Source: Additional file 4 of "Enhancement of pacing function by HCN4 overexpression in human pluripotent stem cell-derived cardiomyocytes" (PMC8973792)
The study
The authors inserted human HCN4, which encodes a channel that carries the pacemaker current, together with EGFP into the AAVS1 locus of human induced pluripotent stem cells (iPSCs). They differentiated these into cardiomyocytes, purified them in glucose-free lactate medium, and compared them in vitro with cardiomyocytes carrying EGFP without HCN4.

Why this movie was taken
It belongs to the recordings of spontaneous activity and shows the HCN4-overexpressing cardiomyocytes on day 27; a companion movie shows non-overexpressing cells. For beating counts, purified cells were plated on laminin-fragment-coated plates at 100,000 per square cm, incubated for 4 days and watched for 15 s under an optical microscope. The caption mentions no drug. Single panel, transmitted light (looks like phase contrast; not stated for this file), no fluorescent marker visible. No clock or scale bar is printed; frame interval and pixel size are not given. Of 355 frames, about 201 are distinct, so some repeat.

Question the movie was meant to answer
Do these cells move or contract spontaneously, and if so how often, how regularly, and how is the motion distributed across the field?

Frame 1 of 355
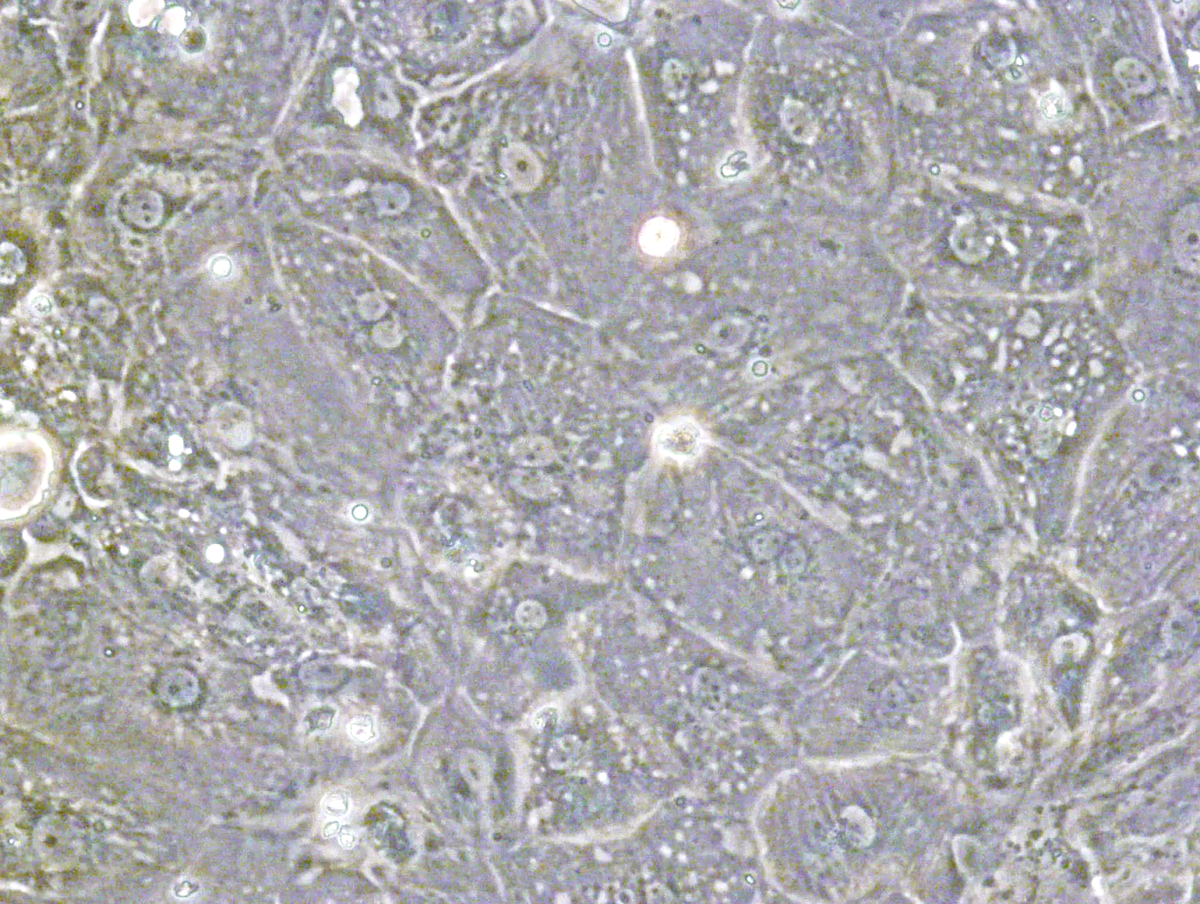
These human iPSC-derived cardiomyocytes form a nearly confluent sheet of broad, flattened cells, the kind of layer in which a beat can pass from cell to cell. Phase-bright borders mark where neighbours meet. Nuclei with distinct nucleoli sit among granules and vesicles, probably mitochondria, lipid droplets and lysosomes, and several cells appear binucleate, as cardiomyocytes often are. Faint parallel fibres in some cells, clearest in the rounded cell near the lower edge, are probably myofibril bundles, though sarcomeres are not resolved. A few rounded, refractile bodies are likely dead or loosely attached cells left from purification and replating.

In cardiomyocytes generally, HCN4 opens on hyperpolarization and carries an inward, mainly sodium current that moves the membrane back toward threshold. The action potential then admits calcium through L-type channels, ryanodine receptors release more from the sarcoplasmic reticulum, and myofilaments shorten until calcium is cleared. Gap junctions spread the excitation. Immature iPSC cardiomyocytes often beat without added HCN4, so the test is whether extra channel changes rate or rhythm, which needs the companion movie.

The sheet looks attached and largely intact, but a single frame cannot tell rest from contraction. Nuclei, granules and borders will serve as natural markers of shortening and relaxation.

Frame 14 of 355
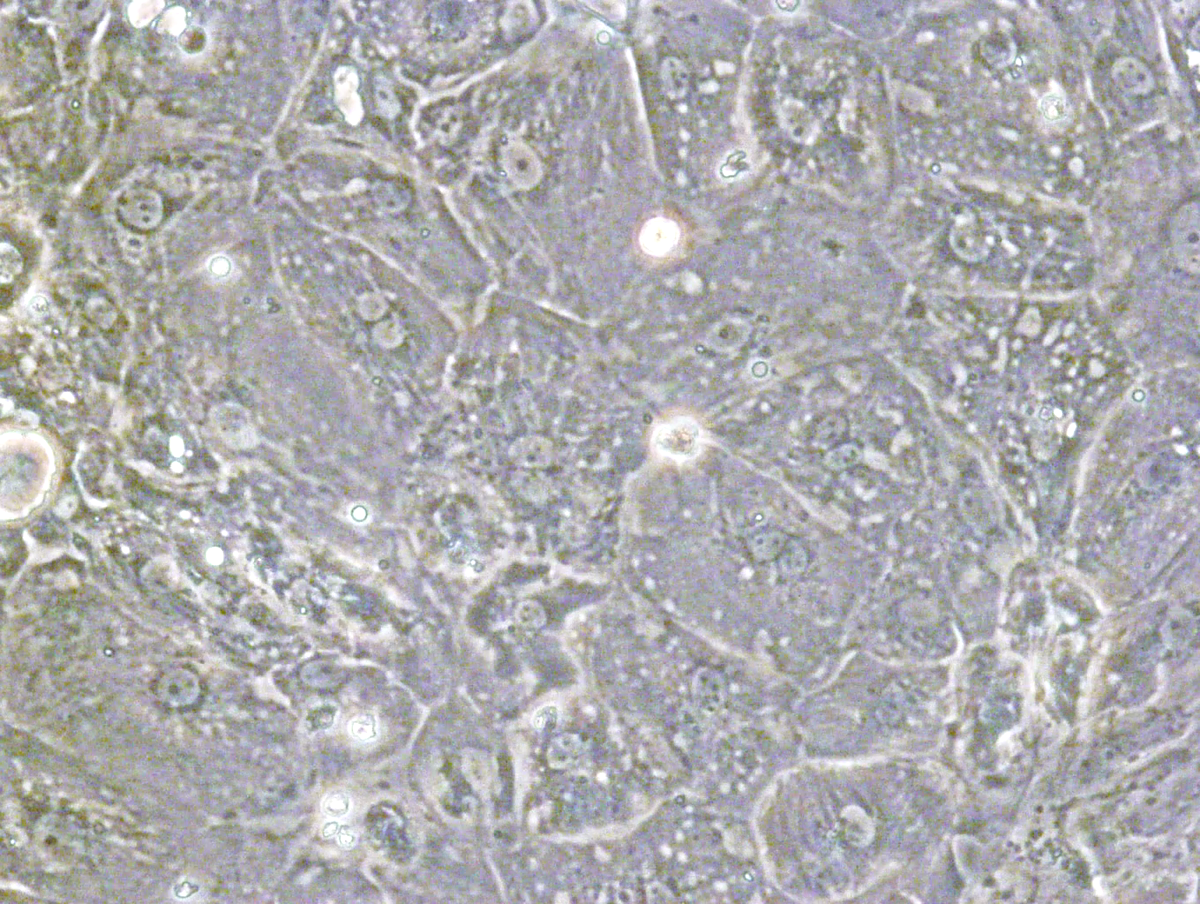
The sheet beats spontaneously. Frame 1 shows rest; the next picture, first shown at frame 2, shows contraction. Granules bunch into radiating clusters beside the nucleus in cells near the lower centre and upper right, and a cell left of the lower centre draws in, its cytoplasm darkening around the nucleus and its border brightening. Nearby loose refractile bodies barely move, which argues against stage drift. The cells keep their footprints, so they shorten nearly isometrically against laminin and neighbours, and the motion is mostly internal.

That picture stands unchanged through frame 13, so neither the speed of onset nor the length of the hold can be read. By frame 14 the granule clusters have dispersed, probably as SERCA and the sodium-calcium exchanger clear calcium. The dark-bodied cell is still largely drawn in, while a lower-left cell with an oval nucleus and one near the top edge, both still smooth at frame 2, are now folded. Cells therefore peak at different times. Delayed excitation, slower excitation-contraction coupling or several pacemaking sites could cause this; in other iPSC-cardiomyocyte sheets, one propagating excitation evoked contractions after differing intervals (PMC7511828). This one beat gives no rate and cannot be credited to HCN4.

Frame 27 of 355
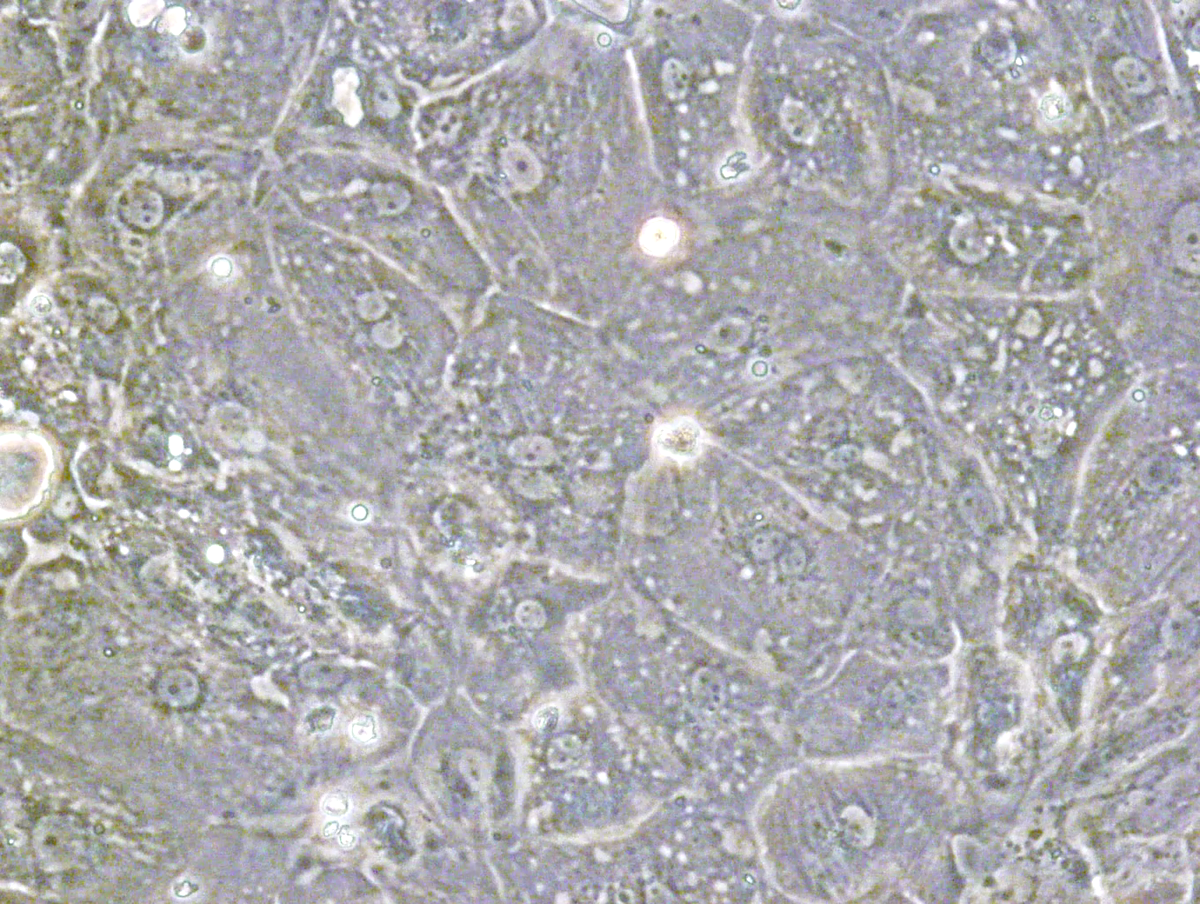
The sheet relaxes, and cells release in order. The granular cells had already let go by frame 14. In the lower-right cell, the arched, bright border and the ridged cytoplasm beneath it slacken at frame 20 and have opened enough by frame 27 to show a clear nucleus. The dark-bodied cell left of the lower centre softens at frame 20 and nearly matches its neighbours by frame 27. The lower-left oval-nucleus cell and the granular top-edge cell are still folded at frame 20, then spread by frame 27, so they release last.

Relaxation runs over several successive pictures, whereas onset fell within one, as expected if myofilaments release only as calcium is pumped out. Elastic recoil, probably from titin and from adhesions to laminin and neighbours, then restores shape. A new picture comes only about every six frames, so these times are coarse.

No new contraction starts here. The staggered release shows that relaxation differs between cells, so separate pacemaking sites are not needed to explain the differences seen so far; the next onset should help decide.

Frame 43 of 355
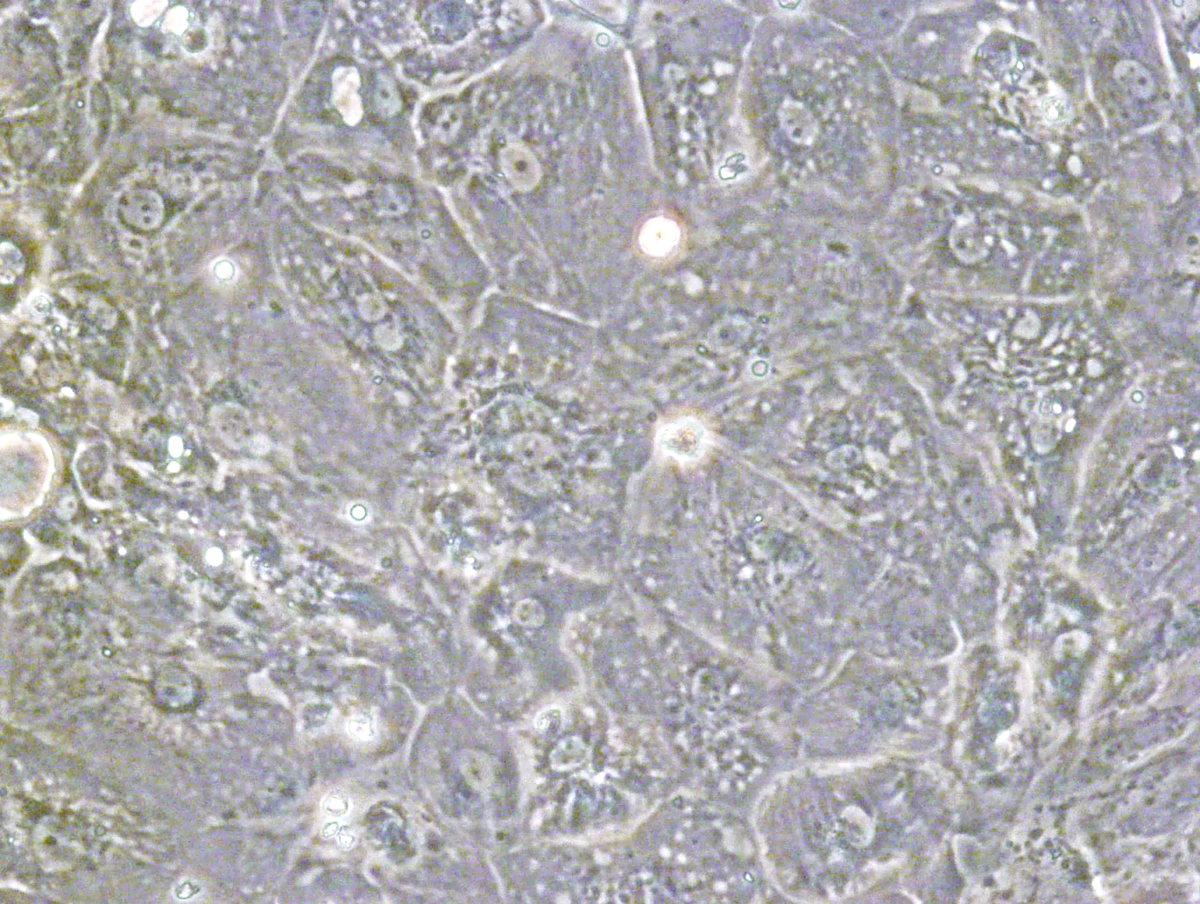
The sheet rests, then fires a second beat. Through frame 38 the cells hold their relaxed shapes; during such a pause, HCN4 current would help bring the membrane back to threshold, though voltage is invisible here.

At frame 39, granules have bunched around the nuclei in the left-central, lower-central and upper-right cells, and a cell near the top edge puckers beside its column of vesicles. The dark-bodied cell draws in again, a dark fold appearing beside its nucleus. Widely separated cells are all moving within one picture step of about six frames, which fits one excitation spreading through gap junctions and weakens the idea of independent pacemaking sites. The lower-right cell with the arched border has begun to fold above its nucleus, but the nucleus stays clear through frame 43. The lower-left oval-nucleus cell looks smoother than at rest, probably stretched by neighbours that are already shortening.

The same cells respond in much the same way. The first contracted pictures of the two beats stand 37 frames apart, but pictures are too sparse for one interval to establish regularity, and without a frame rate there are no beats per minute.

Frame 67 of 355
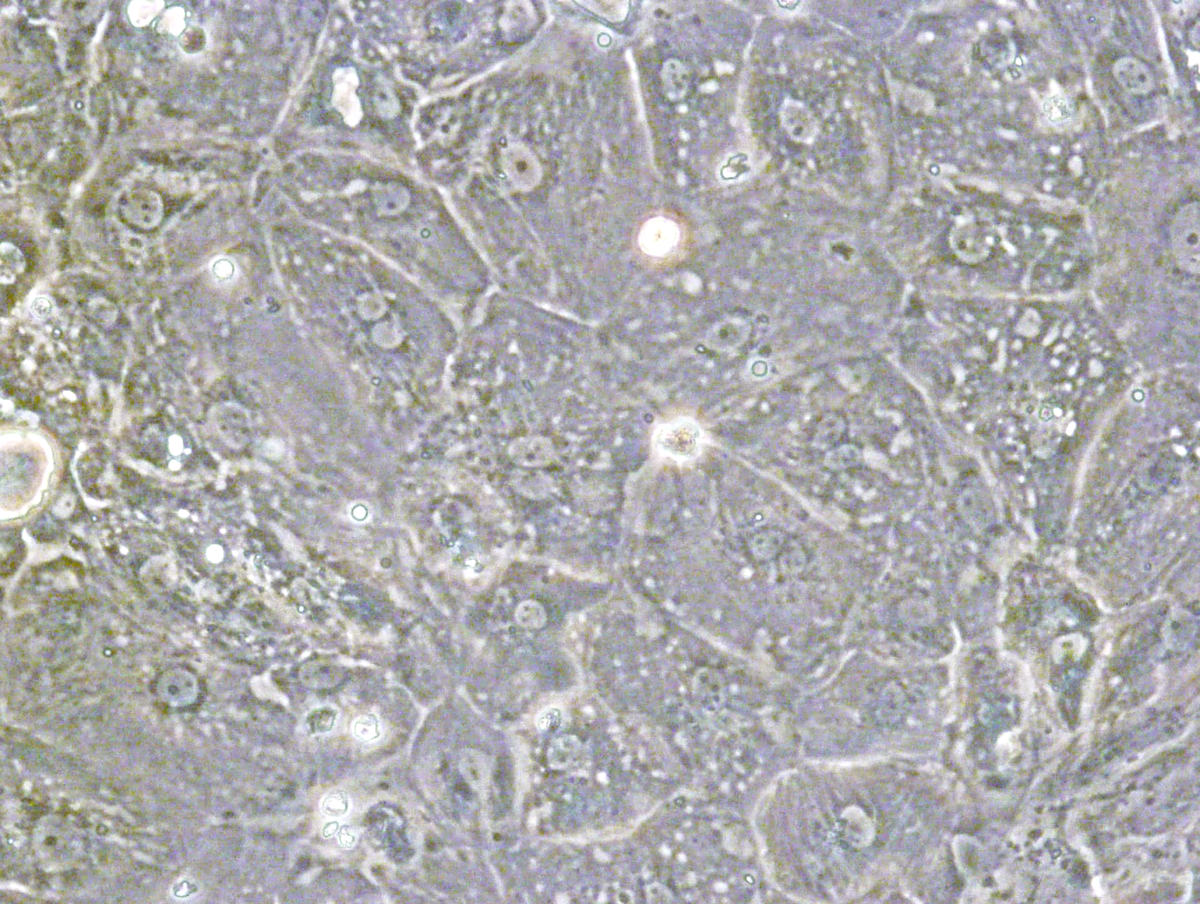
The second beat runs to completion, and its stages repeat those of the first. By frame 46 the upper-right and lower-central cells have let their granules spread, while the lower-right arched cell has folded into bright ridges over the nucleus that was clear at frame 43. The long borders above it straighten toward it, so it probably pulls on its neighbours. The dark-bodied cell also folds further along its upper border, and the top-edge and lower-left oval-nucleus cells are now folded.

Early cells thus relax while others peak. The arched cell had already begun folding at frame 39, so it may be slower to reach its peak rather than late to be excited. The oval-nucleus and top-edge cells were still unfolded then and shorten clearly later. The same order in two beats favours one repeating sequence; slow gap-junctional conduction and slower excitation-contraction coupling both remain possible, and motion alone cannot separate them.

The arched and dark-bodied cells soften by frame 52 and are nearly flat at frame 59. The oval-nucleus and top-edge cells hold their folds at frame 52 and fade by frame 59. The sheet is at rest by frame 65, and no third beat has begun.

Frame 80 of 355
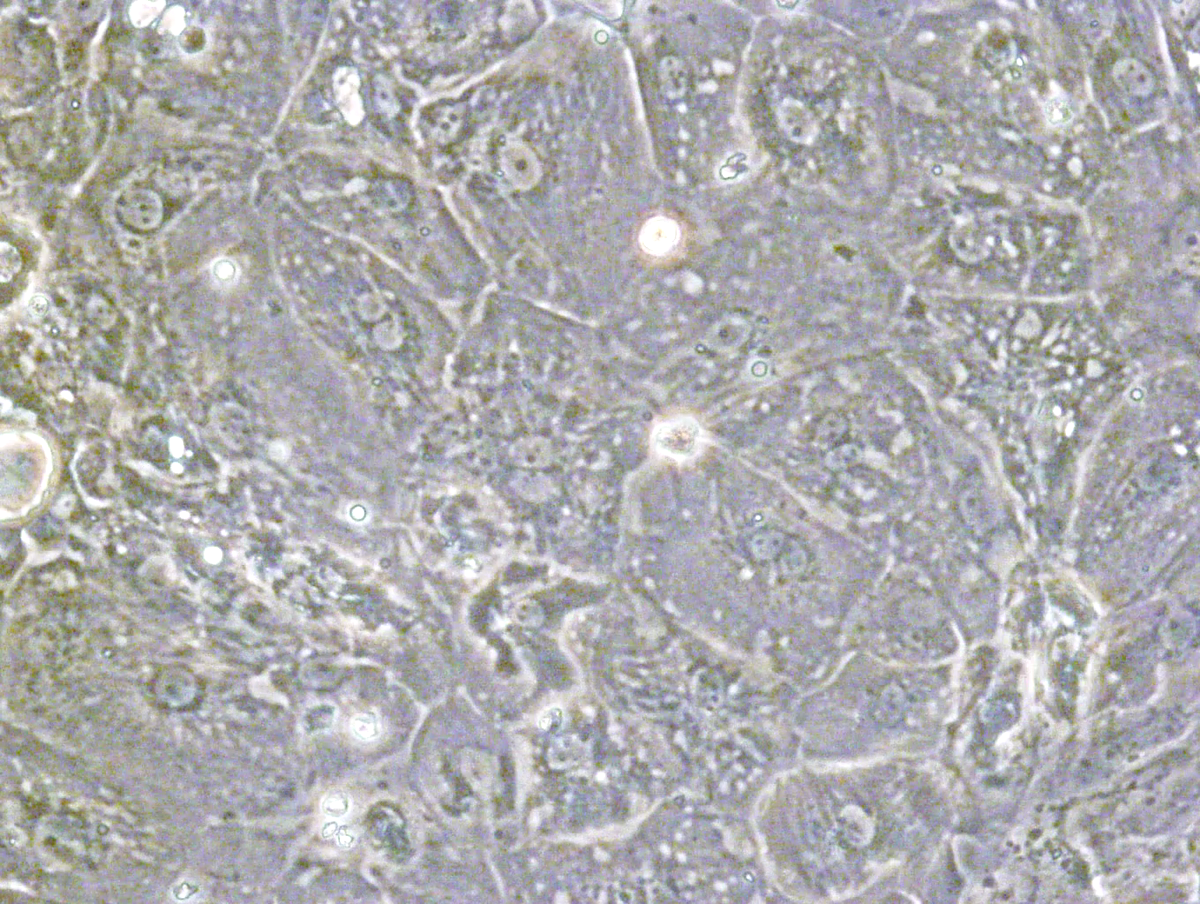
The sheet rests, then fires a third beat, contracted at frame 78. A faint inward drift of granules in the lower-central cell from frame 71 is probably its very start. At frame 78 the dark-bodied cell is buckled into deep folds on two sides, and the lower-right arched cell is in full bright ridges with the long borders above it drawn down. The lower-central and upper-right cells have already let part of their granule bunching go, and the top-edge and oval-nucleus cells are beginning to fold.

This pattern falls between frames 39 and 46 of the second beat. A new picture arrives only about every six frames, so this beat was caught a little later in its course; the arched cell's apparent promptness does not show that it was excited sooner. The cells again follow one sequence, which keeps a single spreading excitation the simplest account.

The first contracted pictures of the last two beats are 39 frames apart, and the true interval could lie anywhere from about 32 to 45 frames. That is compatible with a steady pacemaker, but cannot yet show one, nor whether HCN4 sets the pace.

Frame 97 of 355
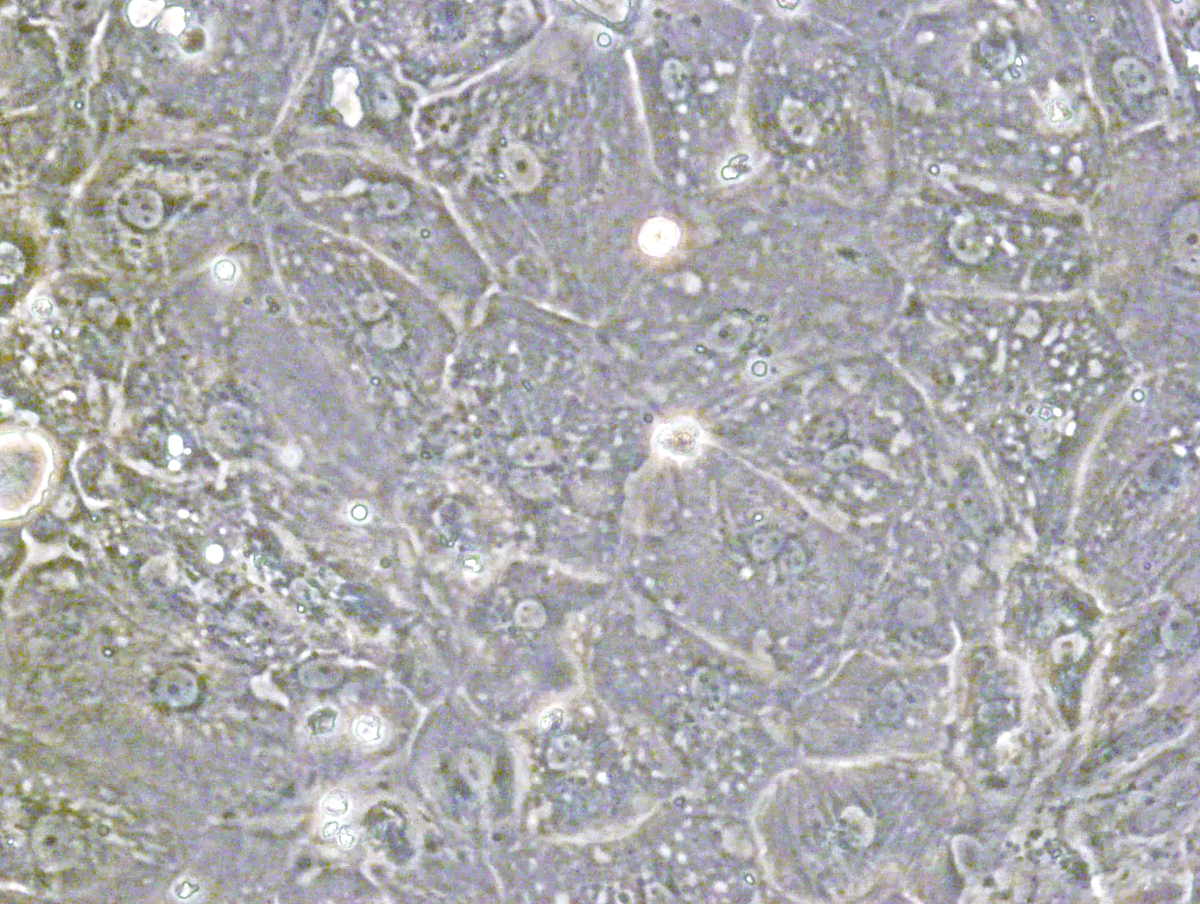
The sheet relaxes from its third beat, and cells release tension at different speeds. By frame 84 the upper-right and lower-central cells have scattered their granules and the dark-bodied cell has softened. The lower-right arched cell is still partly ridged at frame 84, largely open at frame 92 and smooth at frame 97. The oval-nucleus and top-edge cells, by contrast, are most strongly folded at frame 84, keep much of their folds at frame 92, and relax by frame 97.

This is the same order of release as in the second beat: granular cells, then the dark-bodied and arched cells, then the oval-nucleus and top-edge cells. A longer action potential, slower calcium removal, slower cross-bridge release or a different load from neighbours could make a cell slow, and none is measured here. The dark-bodied cell seems to flatten sooner after the first contracted picture than before, but that picture came later in this beat, so no change in relaxation is shown.

No fourth contraction begins. At an interval of 35 to 38 frames, it would be due between about frames 106 and 116.

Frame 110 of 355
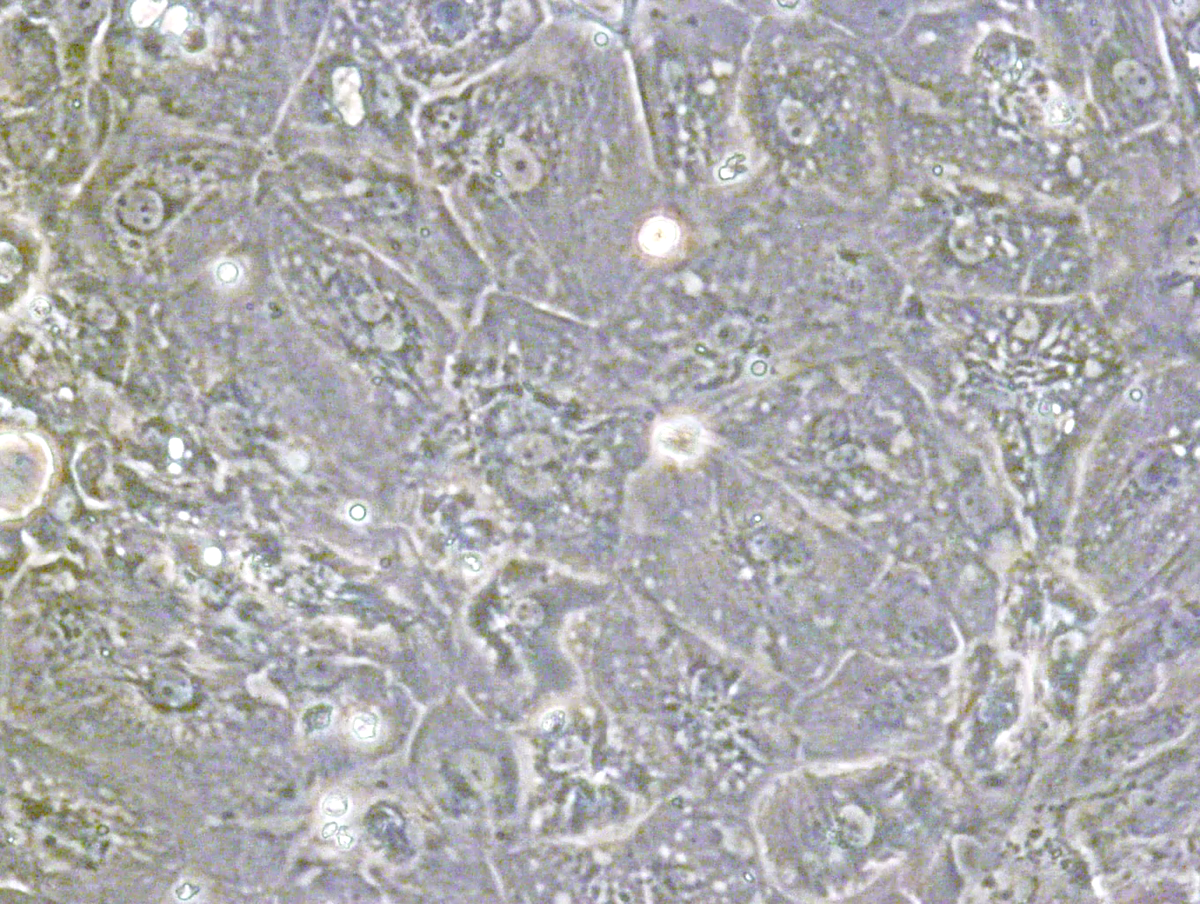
The sheet rests through frame 109, then fires a fourth beat, contracted at frame 110. Granules crowd around the paired nuclei of the left-central binucleate cell and radiate strongly in the lower-central and upper-right cells, while the dark-bodied cell folds beside its nucleus. The lower-right arched cell is forming bright ridges. The top-edge cell has barely begun to gather, and the oval-nucleus cell is still unfolded. Much the same cells respond together across the field, which again favours one excitation spreading through gap junctions.

This picture caught the beat earlier in its course than frame 78 did, since the granular cells are still at their peak and the late cells have not yet folded. The first contracted pictures are therefore only 32 frames apart without the sheet having sped up: two equal intervals of about 35 frames would produce both this gap and the longer one before it. A steady pace remains the simplest reading.

HCN4 current would contribute to the slow depolarization between beats, but voltage is not measured, so nothing here shows what sets the interval.

